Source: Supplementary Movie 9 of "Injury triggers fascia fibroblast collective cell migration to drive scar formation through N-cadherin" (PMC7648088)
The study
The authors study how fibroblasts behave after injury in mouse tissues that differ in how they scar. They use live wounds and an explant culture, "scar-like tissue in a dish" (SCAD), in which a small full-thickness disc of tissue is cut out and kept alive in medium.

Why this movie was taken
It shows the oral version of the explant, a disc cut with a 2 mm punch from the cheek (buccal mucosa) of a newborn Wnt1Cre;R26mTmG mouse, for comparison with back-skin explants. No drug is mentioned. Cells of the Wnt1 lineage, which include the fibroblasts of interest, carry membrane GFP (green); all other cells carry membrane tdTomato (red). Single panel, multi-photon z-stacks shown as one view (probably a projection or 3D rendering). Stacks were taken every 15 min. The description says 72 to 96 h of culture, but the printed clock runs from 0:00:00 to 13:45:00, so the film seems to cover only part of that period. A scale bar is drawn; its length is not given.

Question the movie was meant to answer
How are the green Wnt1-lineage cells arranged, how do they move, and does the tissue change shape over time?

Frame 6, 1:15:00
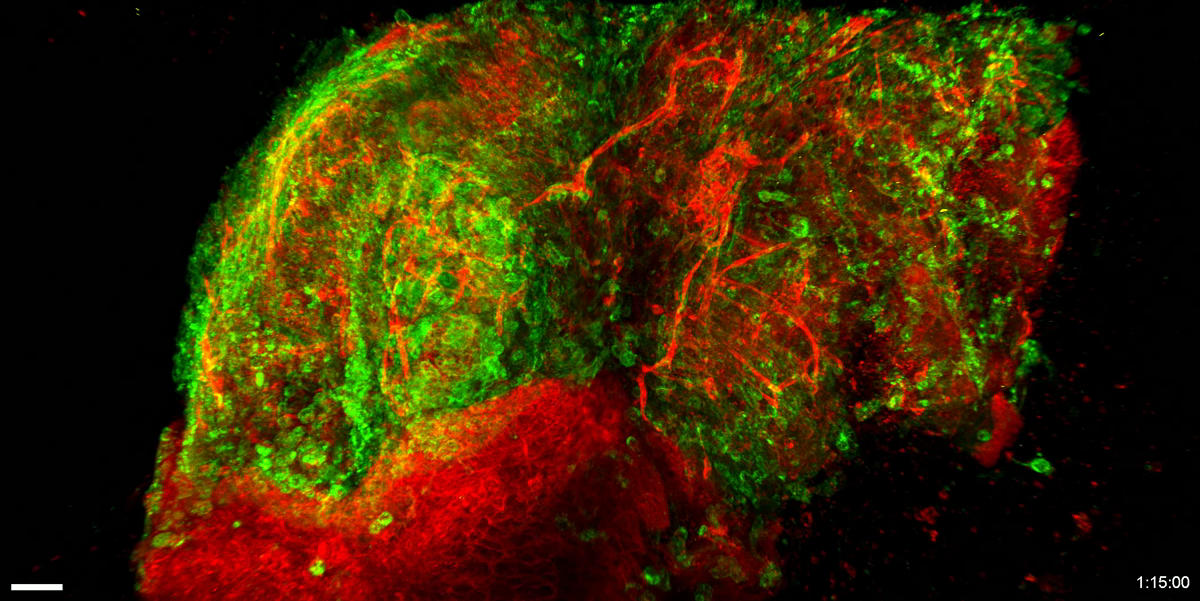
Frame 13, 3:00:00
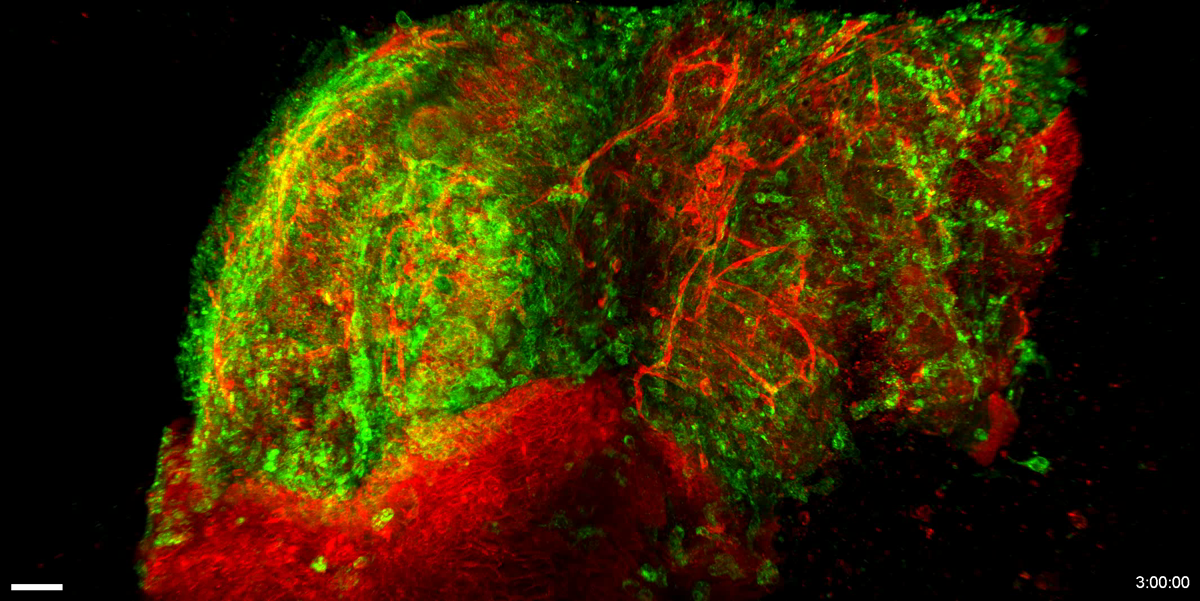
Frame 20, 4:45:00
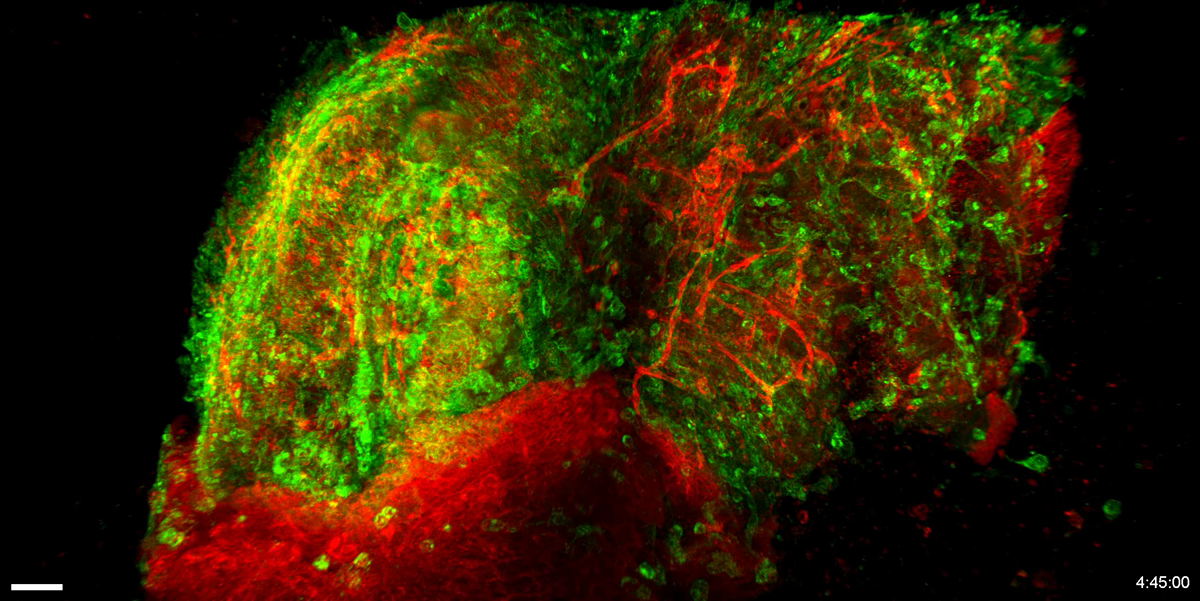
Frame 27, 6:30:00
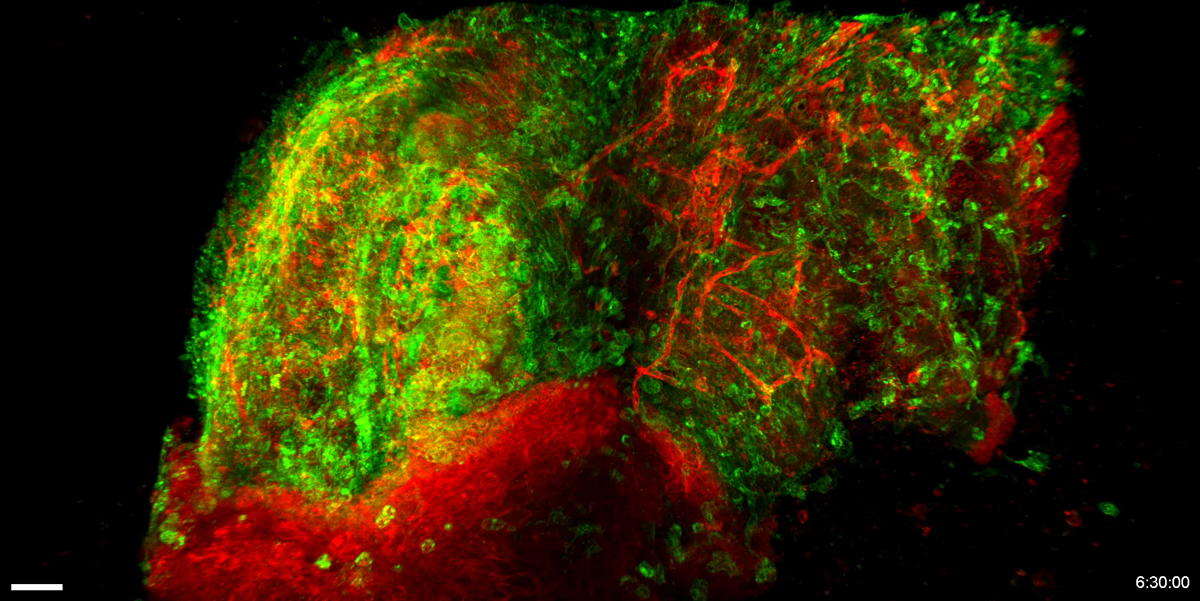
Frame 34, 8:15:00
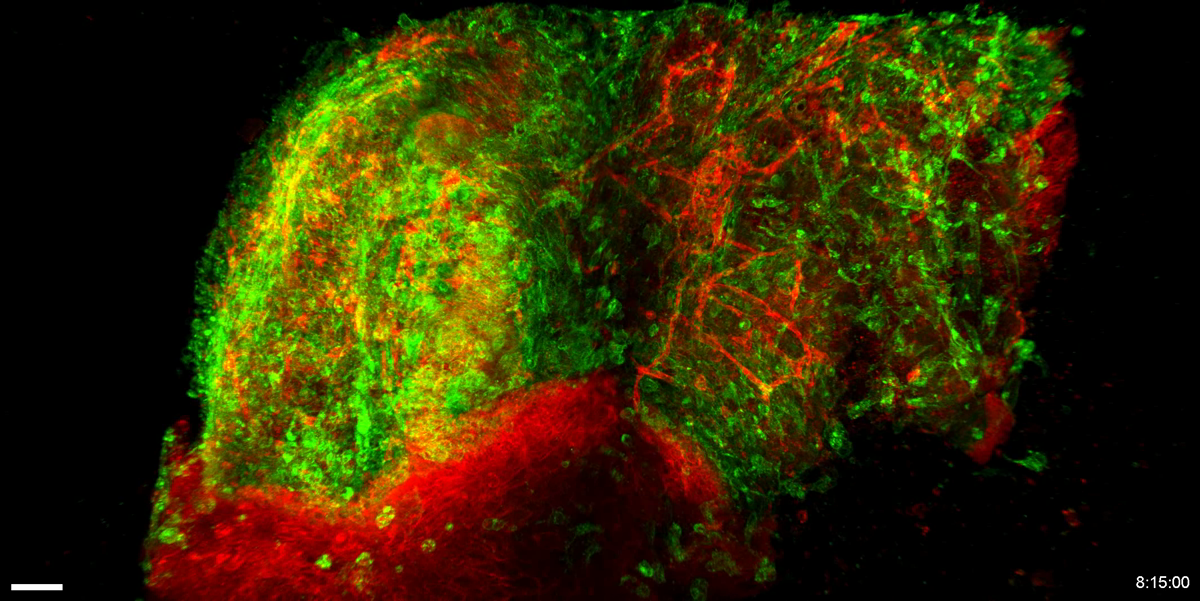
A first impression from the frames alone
A honeycomb tdTomato layer spreads over GFP-rich stroma and the vessel-like lattice in its path disappears. Frames: at 0:00 this area shows GFP whorls and a clear branching tdTomato lattice. From about 1:15 fine polygonal membranes with mixed tdTomato and GFP signal extend from the epithelial side. By about 8:15 to 11:45 they form dome-like lobules over most of the area, and only short cord fragments remain. The area hardly narrows after 6:30, so compaction alone does not explain the later part. Established: epithelium can creep over cut connective tissue, and endothelium can regress without flow. Inference: the explant is probably resurfacing itself while its fibroblasts stay largely in place. Tissue rising through the imaged depth is the main alternative.

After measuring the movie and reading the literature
Red mesh brightens in place, not spreading
In one cultured cheek explant a fine red cell mesh becomes visible over about ten hours while a nearby vessel-like net fades, but the mesh brightens over most of its area at about the same time instead of advancing from the epithelium, so tissue moving in depth is a likelier, though untested, explanation than a sheet crawling over the wound.

Two things could not be tested: whether the tissue changes depth, since the file holds one projection, and what the red cells are, since nothing is stained. Everything below concerns one lobe in one movie.

In this newborn mouse cheek explant Wnt1-lineage cells are green and all others red. The first reader saw a red honeycomb spread from the epithelium and a vessel-like lattice vanish, and suggested resurfacing.

The appearances are real in part. Red rises in 3 of 3 boxes within the lobe (dome 106 to 176) and falls in the right lobe, cleft and lower epithelium, so global scaling or bleaching alone cannot cause it. The central lattice loses ridge area, 0.12 to 0.021, while the right-lobe lattice keeps 0.107. However, a trunk outside the mesh also falls to 0.070, and motion-corrected central peaks drop only from 230 to 192. Loss of contrast and true thinning remain about equally likely.

The spread is not supported. A crawling sheet should reach near tissue first. After motion correction, 7 of 10 distance bins reach half-rise at frame 17; the two nearest the border are later, frames 23 and 21. The same code recovers a synthetic front (11 to 43, rho 1.00) and gives a flat profile for a synthetic fade. A meshed dome is present at frame 1, its texture moves toward the border by 12 px up to frame 27, and green over the dome is not covered.

Several measurements go the other way. The farthest bins fill last, frame 27. After frame 27 the dome recedes about 5 px from the epithelium. In a narrow border strip green falls as red rises (29 to 2 at y 470), as local covering, or a small shift of the epithelium, would give. So short-range creep is not excluded; creep across the whole lobe is unlikely.

My best reading, about 55%, is that a layer already present is revealed as the lobe deforms; the left lobe moves about 25 px inward. Depth change is inference. In-place growth of hidden non-Wnt1 cells is the main alternative.

Repetition is not testable in the 4 other movies opened. The paper's oral SCAD figures, Fig. 3 and Supplementary Fig. 7h, and the passages read do not report it. Nearest opened work measures epithelial tongues and CD31 in cultured human skin. Raw z-stacks with keratin and CD31 stains would decide. Interest is low.

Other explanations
1. Epithelium creeping over cut stroma, as the reader proposed. Across the whole lobe: about 10%. For: polygonal texture, continuity with the border, last filling at the tip, known re-epithelialisation in culture. Against: 7 of 10 bins simultaneous, border bins later than the middle, green not covered over the dome. In a narrow strip at the border: about 25%, since green falls there (29 to 2 at y 470) as red rises; a shift of the epithelium by about 7 px could give the same.
2. Growth or coalescence in place of non-Wnt1 cells already in the lobe (buried epithelium, gland or appendage bud, other mesenchyme): about 25%. For: slow in-place rise (20-80% in 18 frames). Against: no marker, no divisions counted.
3. Display scaling or bleaching alone: under 5%, because red rises here and falls elsewhere.
Lattice, separately: true thinning or retraction about 50%, contrast loss or leaving the imaged depth about 50%. For thinning: left strand peaks fall 224 to 161 with background nearly the same at both ends. Against: the upper right trunk also fades without any mesh.

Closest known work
Nearest opened: PMC7935818 (by passage): organ-cultured wounded human skin, epithelial tongues and CD31 cells/lumina measured; both lower under 'pathological' medium at about three days. Same: epithelial repair and vessel markers in cultured tissue. Differs: human skin, fixed sections, stains, no live mesh. PMC6213988 (opened by passage): ex vivo human skin wounds with a visible advancing epithelial edge at days 9-14; here no such edge is measurable. PMC7648088 (source): same movie, fibroblast behaviour only. PMC6736903 (abstract only): keratinocytes seeded on explanted dermis. Left as new: nothing established; only an unexplained in-place brightening in one lobe.

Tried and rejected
First flow run returned no output, repeated on a crop. Texture orientation was weak and did not separate mesh from epithelium. Texture correlation with frame 25 decays in all three areas and did not settle identity. Frames 53-56 were considered as a natural depth shift but look mainly like lateral displacement. The scale bar has no printed length, so no micron sizes are given. The last literature search was refused because the call limit was reached.

